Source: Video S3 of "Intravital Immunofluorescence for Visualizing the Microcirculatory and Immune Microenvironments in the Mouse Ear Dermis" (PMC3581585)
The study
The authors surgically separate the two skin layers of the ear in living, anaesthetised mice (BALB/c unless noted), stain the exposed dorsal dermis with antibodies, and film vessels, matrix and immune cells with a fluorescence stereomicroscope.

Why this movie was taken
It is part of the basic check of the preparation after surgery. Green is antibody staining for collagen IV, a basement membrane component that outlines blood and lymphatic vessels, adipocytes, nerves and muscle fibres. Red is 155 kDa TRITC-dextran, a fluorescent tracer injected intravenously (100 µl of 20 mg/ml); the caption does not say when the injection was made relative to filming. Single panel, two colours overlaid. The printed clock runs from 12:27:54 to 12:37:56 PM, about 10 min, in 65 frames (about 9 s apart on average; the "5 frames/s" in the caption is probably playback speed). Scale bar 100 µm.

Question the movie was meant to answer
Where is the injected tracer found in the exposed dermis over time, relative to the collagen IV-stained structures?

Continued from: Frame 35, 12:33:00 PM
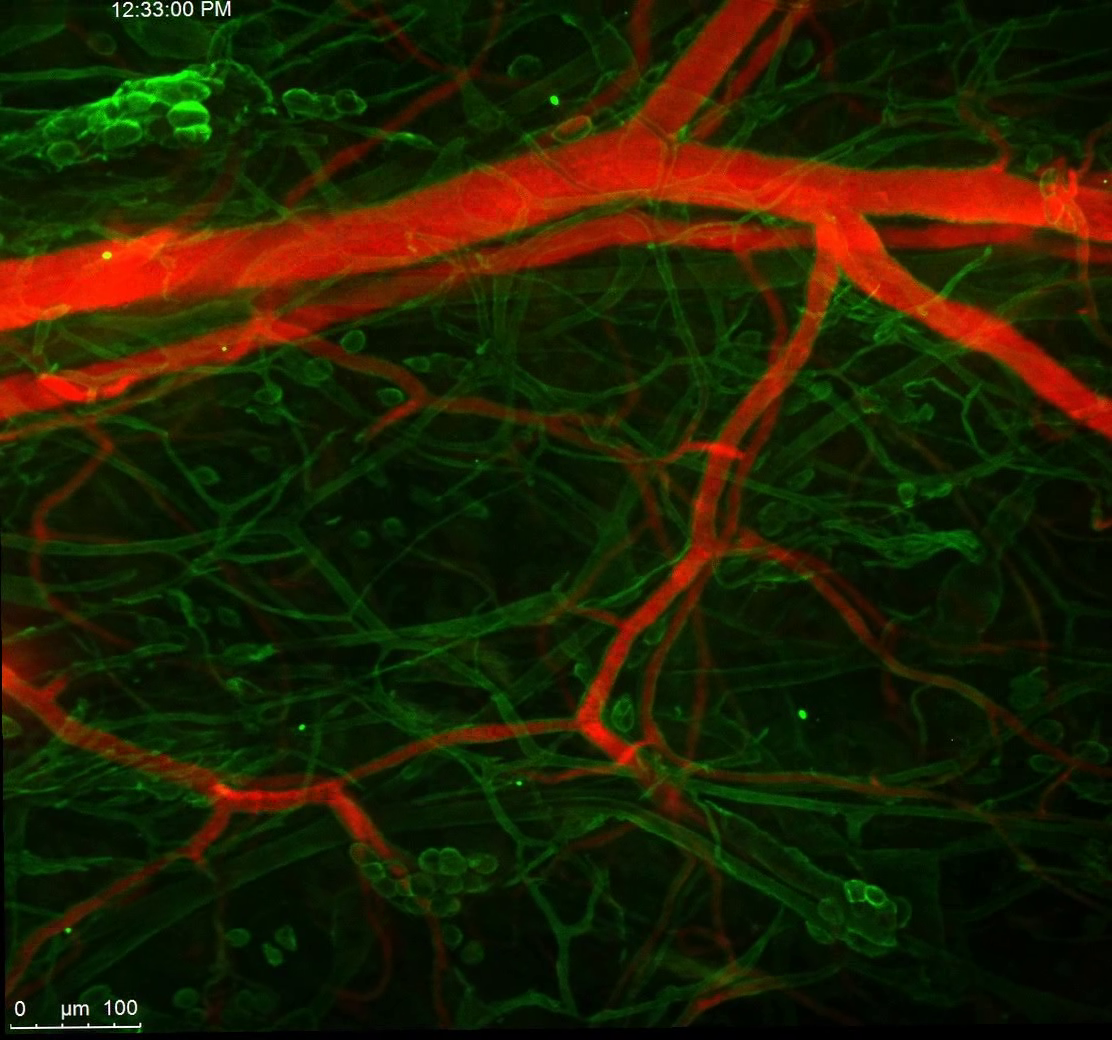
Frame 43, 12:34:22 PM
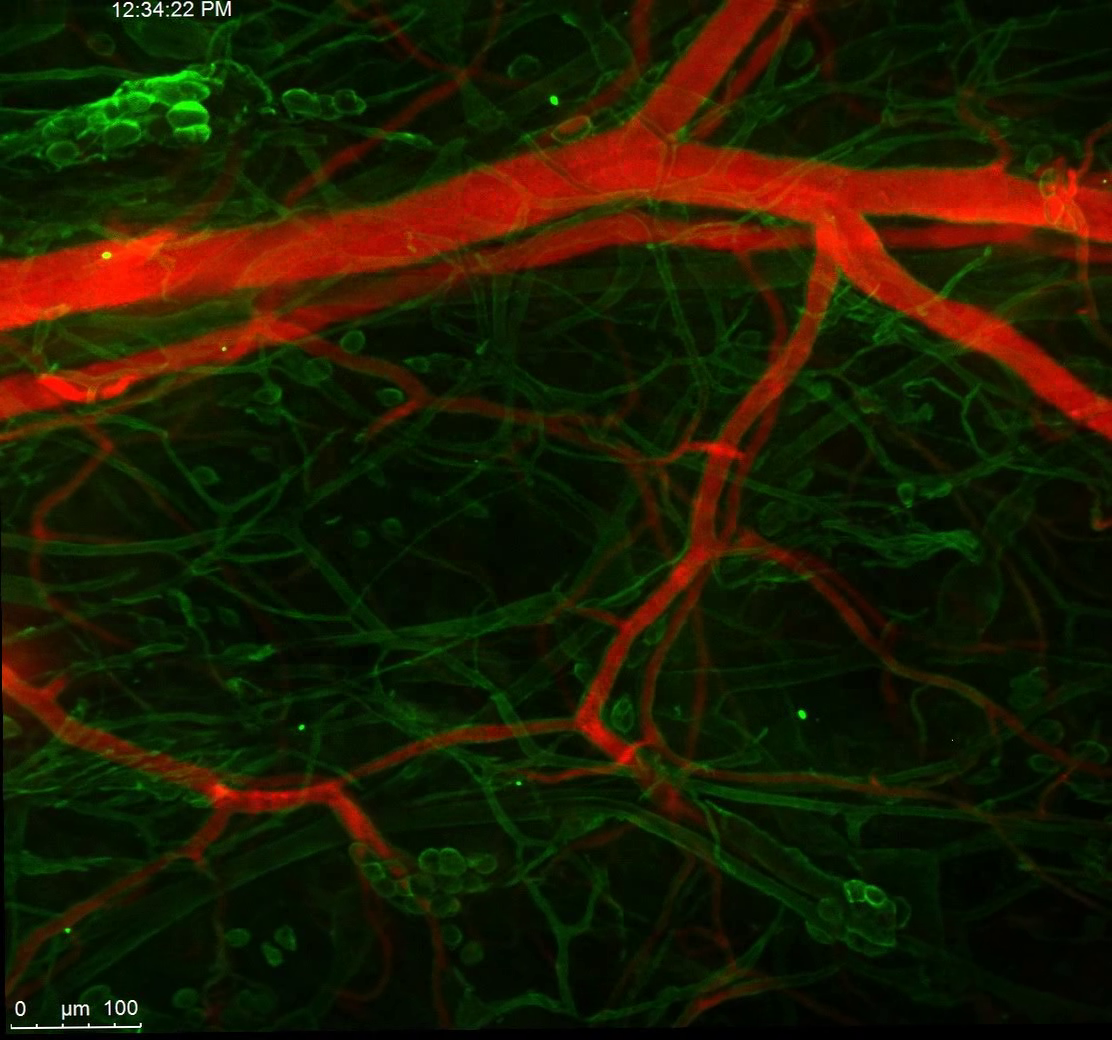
The bed is close to a plateau: the main vessels keep their pattern and calibre, and the slow filling of fine vessels is nearly finished. The cross-branch over the paired side branches and its continuation toward a thin vessel hold the tracer they gathered over the preceding minutes, with no sudden change. This probably joins two perfused territories, although overlapping vessels at different depths could mimic a junction. Only the outer end of the twig beside the bend still gains clearly. Filling this gradual fits slow or intermittent flow, or diffusion into nearly still plasma, better than the release of a plug.

Some capillaries have therefore taken minutes to show tracer, so a sleeve without tracer is not necessarily a nerve or lymphatic.

The haze beside the lower network stops growing. Its level and reach, about 80 µm, hold for 80 s, so dextran entry has slowed or is balanced by removal, perhaps into lymphatics. No similar haze builds around other vessels or adipocytes after more than six minutes. Trunk tracer and collagen IV both fall by about 15%, more plausibly from bleaching or focus than from tracer clearance or basement membrane loss.

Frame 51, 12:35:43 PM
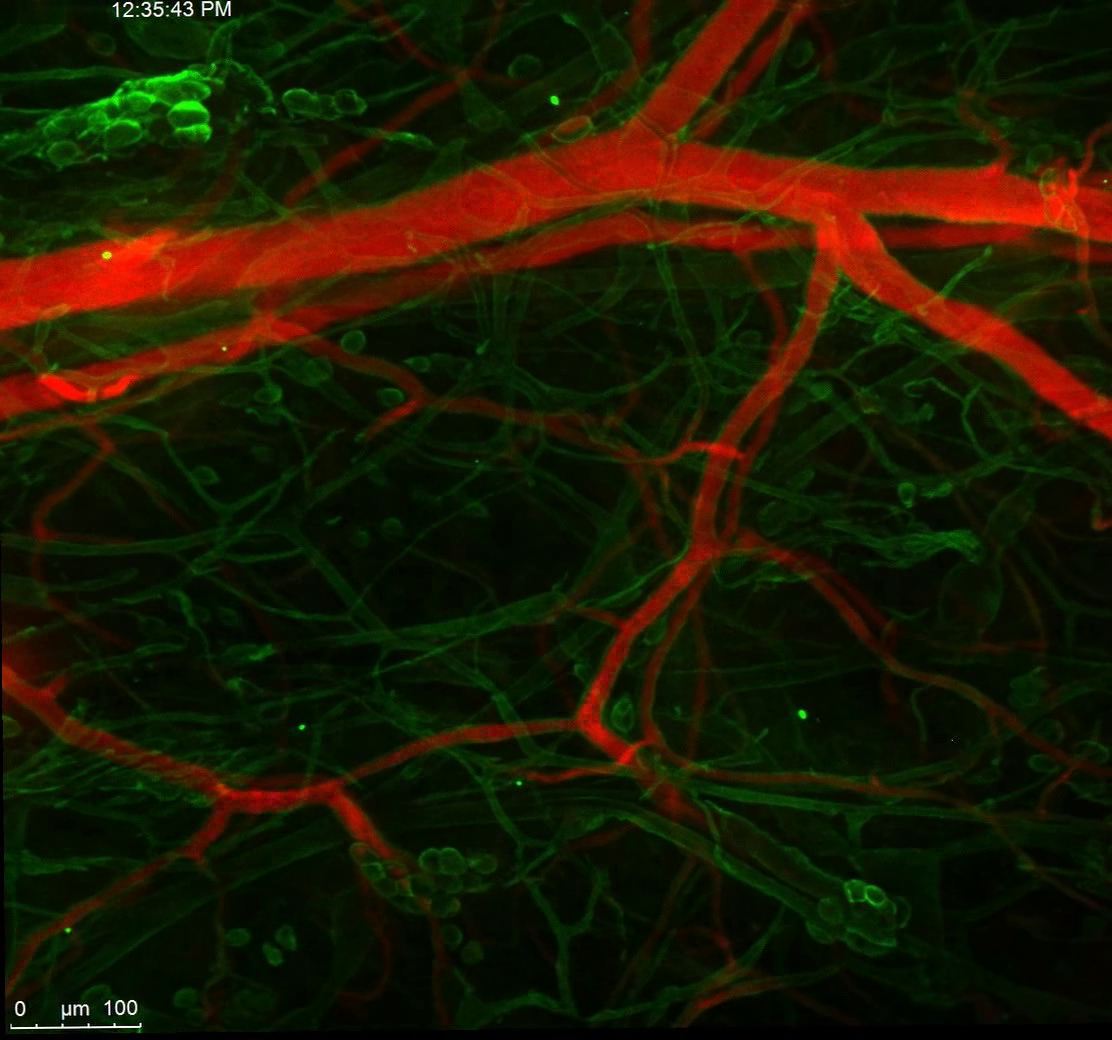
Blood is moving through the lower network, and this interval shows which way. The short segment between its two junctions, just above the grape-like adipocyte cluster, loses much of its TRITC-dextran signal about 30 s into the interval. About 10 s later the dimming has reached the slender vessel and the lower bridge, and 10 s after that the upper bridge, while the first segment has recovered. A tracer-poor stretch of blood, probably rich in red cells, which exclude the tracer, thus travels toward the wider side branch at roughly 20 µm/s. This is the direction the first tracer took, and it fits drainage toward the trunk. The stub beyond the bend stays bright as the dip passes its mouth, so little of this stream enters it.

The cross-branch over the paired side branches stays filled, supporting a lasting connection.

The haze beside the lower network dims by about a quarter, but the adjoining vessel and nearby matrix dim with it, so a small focus or signal shift is likelier than clearance. It does not spread further. The remaining matrix gains no visible tracer after nearly eight minutes.

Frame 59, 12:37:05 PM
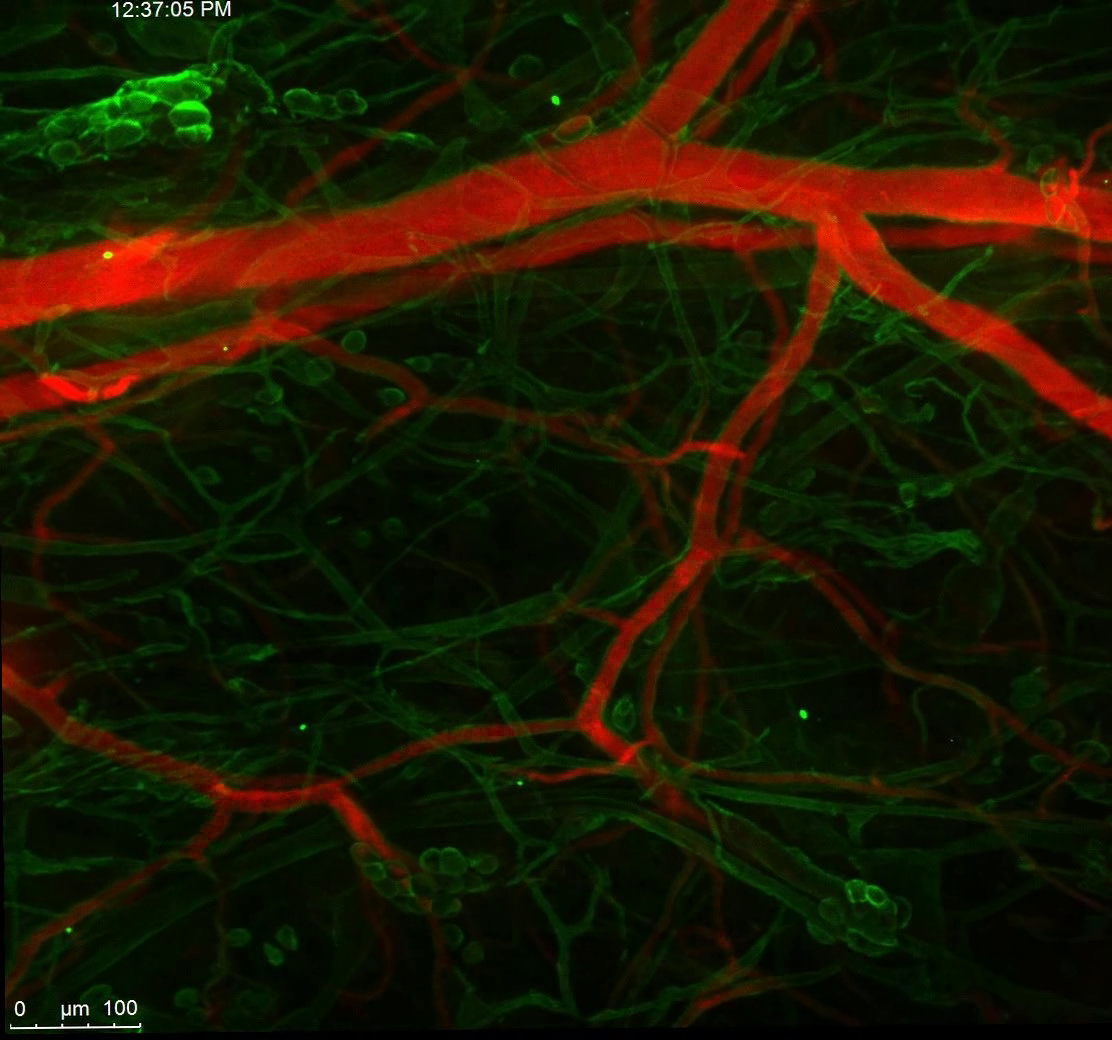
The bed stays close to steady for another 80 s: the trunk, its presumed arteriolar companion and their branches keep their calibre. The short segment above the grape-like adipocyte cluster remains labelled after its recovery, and so does the cross-branch over the paired side branches. The far ends of that cross-branch's continuation and of the twig beside the bend gain a little more TRITC-dextran, so a few nearly still capillaries are still taking up tracer.

The haze beside the lower network persists without growing or fading. Dextran there probably remains in the matrix around the leaking site; slow clearance would be expected if the drainage of this large molecule is poor. Leakage after surgery is plausible in this preparation, since another film of it shows lymphatic capillaries collecting leaked dextran. No new lymphatic-like tube clearly fills here.

Elsewhere, after just over nine minutes, the tracer lies inside a subset of collagen IV sleeves, with no growing haze. In mouse ears, histamine makes venules leak a smaller, 70 kDa dextran within 5 min [PMC4497677], so a similar widespread venular response is not evident here. Smaller molecules could still be crossing unseen.

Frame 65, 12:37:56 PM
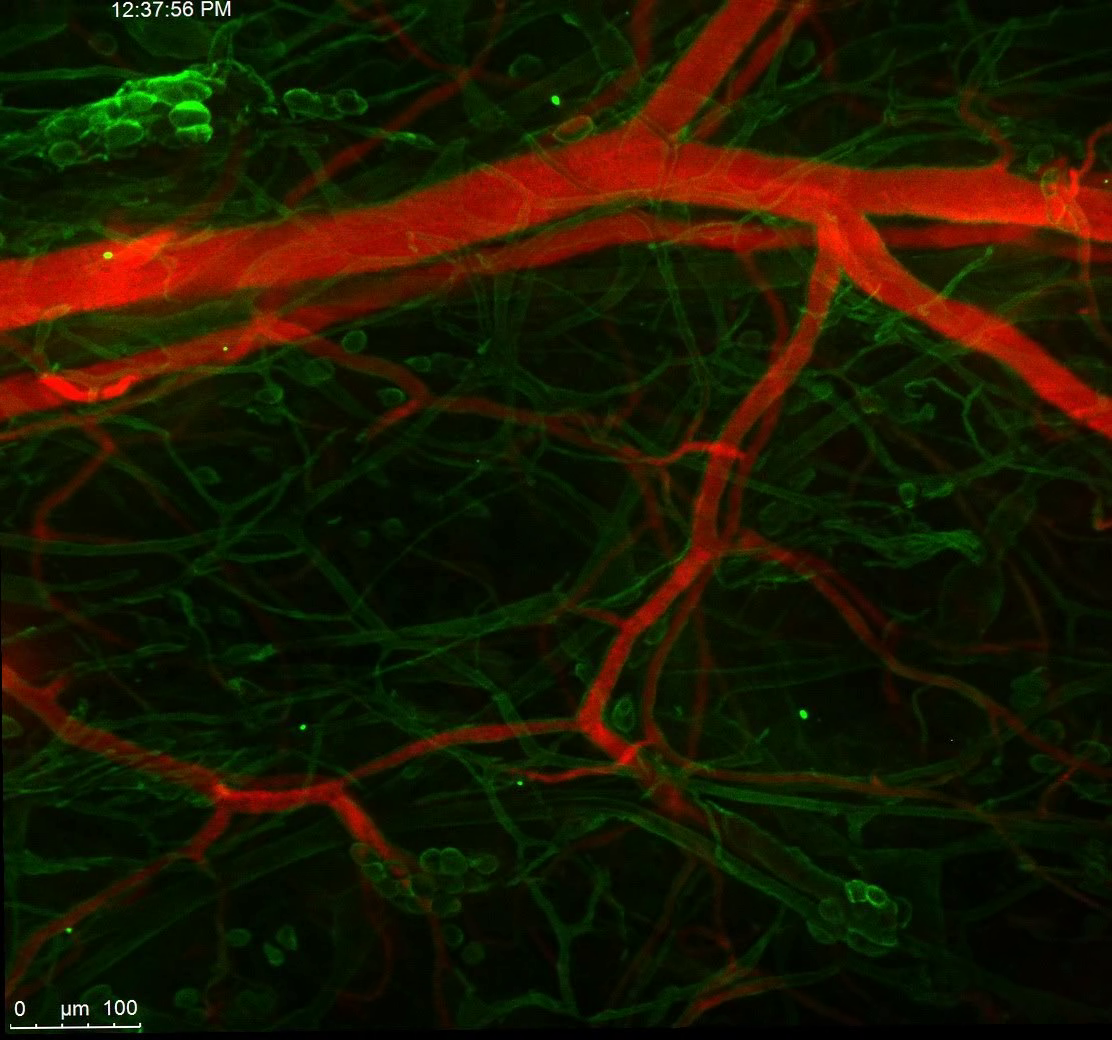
The bed ends in a near-steady state: over these last 50 s no vessel clearly fills, empties or changes calibre, and the late-filling cross-branch over the paired side branches keeps its TRITC-dextran.

Ten minutes in, nearly all visible tracer lies inside a subset of the collagen IV sleeves: the trunk, its presumed arteriolar companion, their branches and some capillaries. The exception is the haze around the lower network's main vessel at the edge of the field, which grew outward in the first five minutes and then stopped spreading. It most likely marks a local leak, perhaps where surgery injured a vessel. Over the rest of the field the endothelium has kept this large dextran in the plasma, so surgery and staining have not caused general gross leakage. Slow leakage, or passage of smaller molecules, remains untested.

The early front and the later dip show blood moving from the lower network through the bridge toward the wider side branch at roughly 20-25 µm/s; flow elsewhere is unresolved. The sleeves without tracer are probably a mix of nerves, muscle fibres, lymphatics and unperfused capillaries, which collagen IV alone cannot separate.

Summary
Heart-driven plasma carries TRITC-dextran through branching vessels. Their endothelium retains large molecules, and collagen IV basement membrane sheathes them along with adipocytes and other structures. At 12:27:54 no tracer is evident. By 12:28:05 it fills a broad trunk, probably a venule, its narrower companion, probably an arteriole, and many branches. In the lower network a front is caught: it passes through the bend and up the bridge to the wider side branch by about 12:28:26, at roughly 25 µm/s.

The large vessels then keep their calibre and pattern, while fine vessels fill over minutes. The twig off the bridge fills mainly by 12:29:40, and the cross-branch over the paired side branches gradually between 12:28:26 and about 12:33. The twig beside the bend fills mostly between 12:29 and 12:34. Near 12:35 a tracer-poor stretch of blood follows the same route as the first front, at roughly 20 µm/s. From about 12:28:40 a soft haze grows beside the lower network's main vessel at the edge of the field, spreads to about 80 µm by 12:33, and then stops growing.

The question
The injected tracer is found mainly inside a subset of collagen IV-lined tubes: trunk, companion, branches and some capillaries. It is absent at 12:27:54, widespread by 12:28:05 and still mostly intravascular at 12:37:56. The exception is the haze beside the lower network, most likely a local leak into the matrix. No comparable haze builds elsewhere or around adipocytes.

The movie answers this clearly for gross distribution over ten minutes. It answers only partly for barrier integrity, because the haze's source lies at or beyond the edge of the field, and slow leakage and smaller molecules are not tested. Filling of the trunk was missed, flow direction is resolved only through the bridge, and collagen IV alone cannot identify the tracer-free sleeves.

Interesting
1. The haze brightens near the vessel first and 50-60 µm away more than a minute later, as spreading tracer would, and then levels off. A vessel injured by surgery that later sealed, or leakage balanced by lymphatic uptake, could explain this. Confidence in a local leak is moderate, because a deep lymphatic filling slowly could look similar; LYVE-1 staining, depth sectioning and a wider field would test it.

2. Some fine vessels fill over minutes yet end up brighter than wider ones, such as the twig beside the bend and a short curved segment over the trunk's companion (mostly 12:28:36 to 12:33). A vessel from the trunk also fills slowly toward the brightest adipocyte cluster. They may hold nearly still, red-cell-poor plasma that tracer enters by slow flow or diffusion; the later dip bypassing the stub beyond the bend supports this for that vessel. Late filling is fairly certain, its cause is not. Labelled red cells and fast confocal imaging would test this.

3. A Y-shaped, capillary-like collagen IV sleeve below the grape-like cluster shows no clear tracer throughout. It could be an unperfused capillary, an empty sleeve left by regression, or a lymphatic or nerve. Confidence is low; CD31, LYVE-1 and nerve markers plus a vasodilator would separate these.

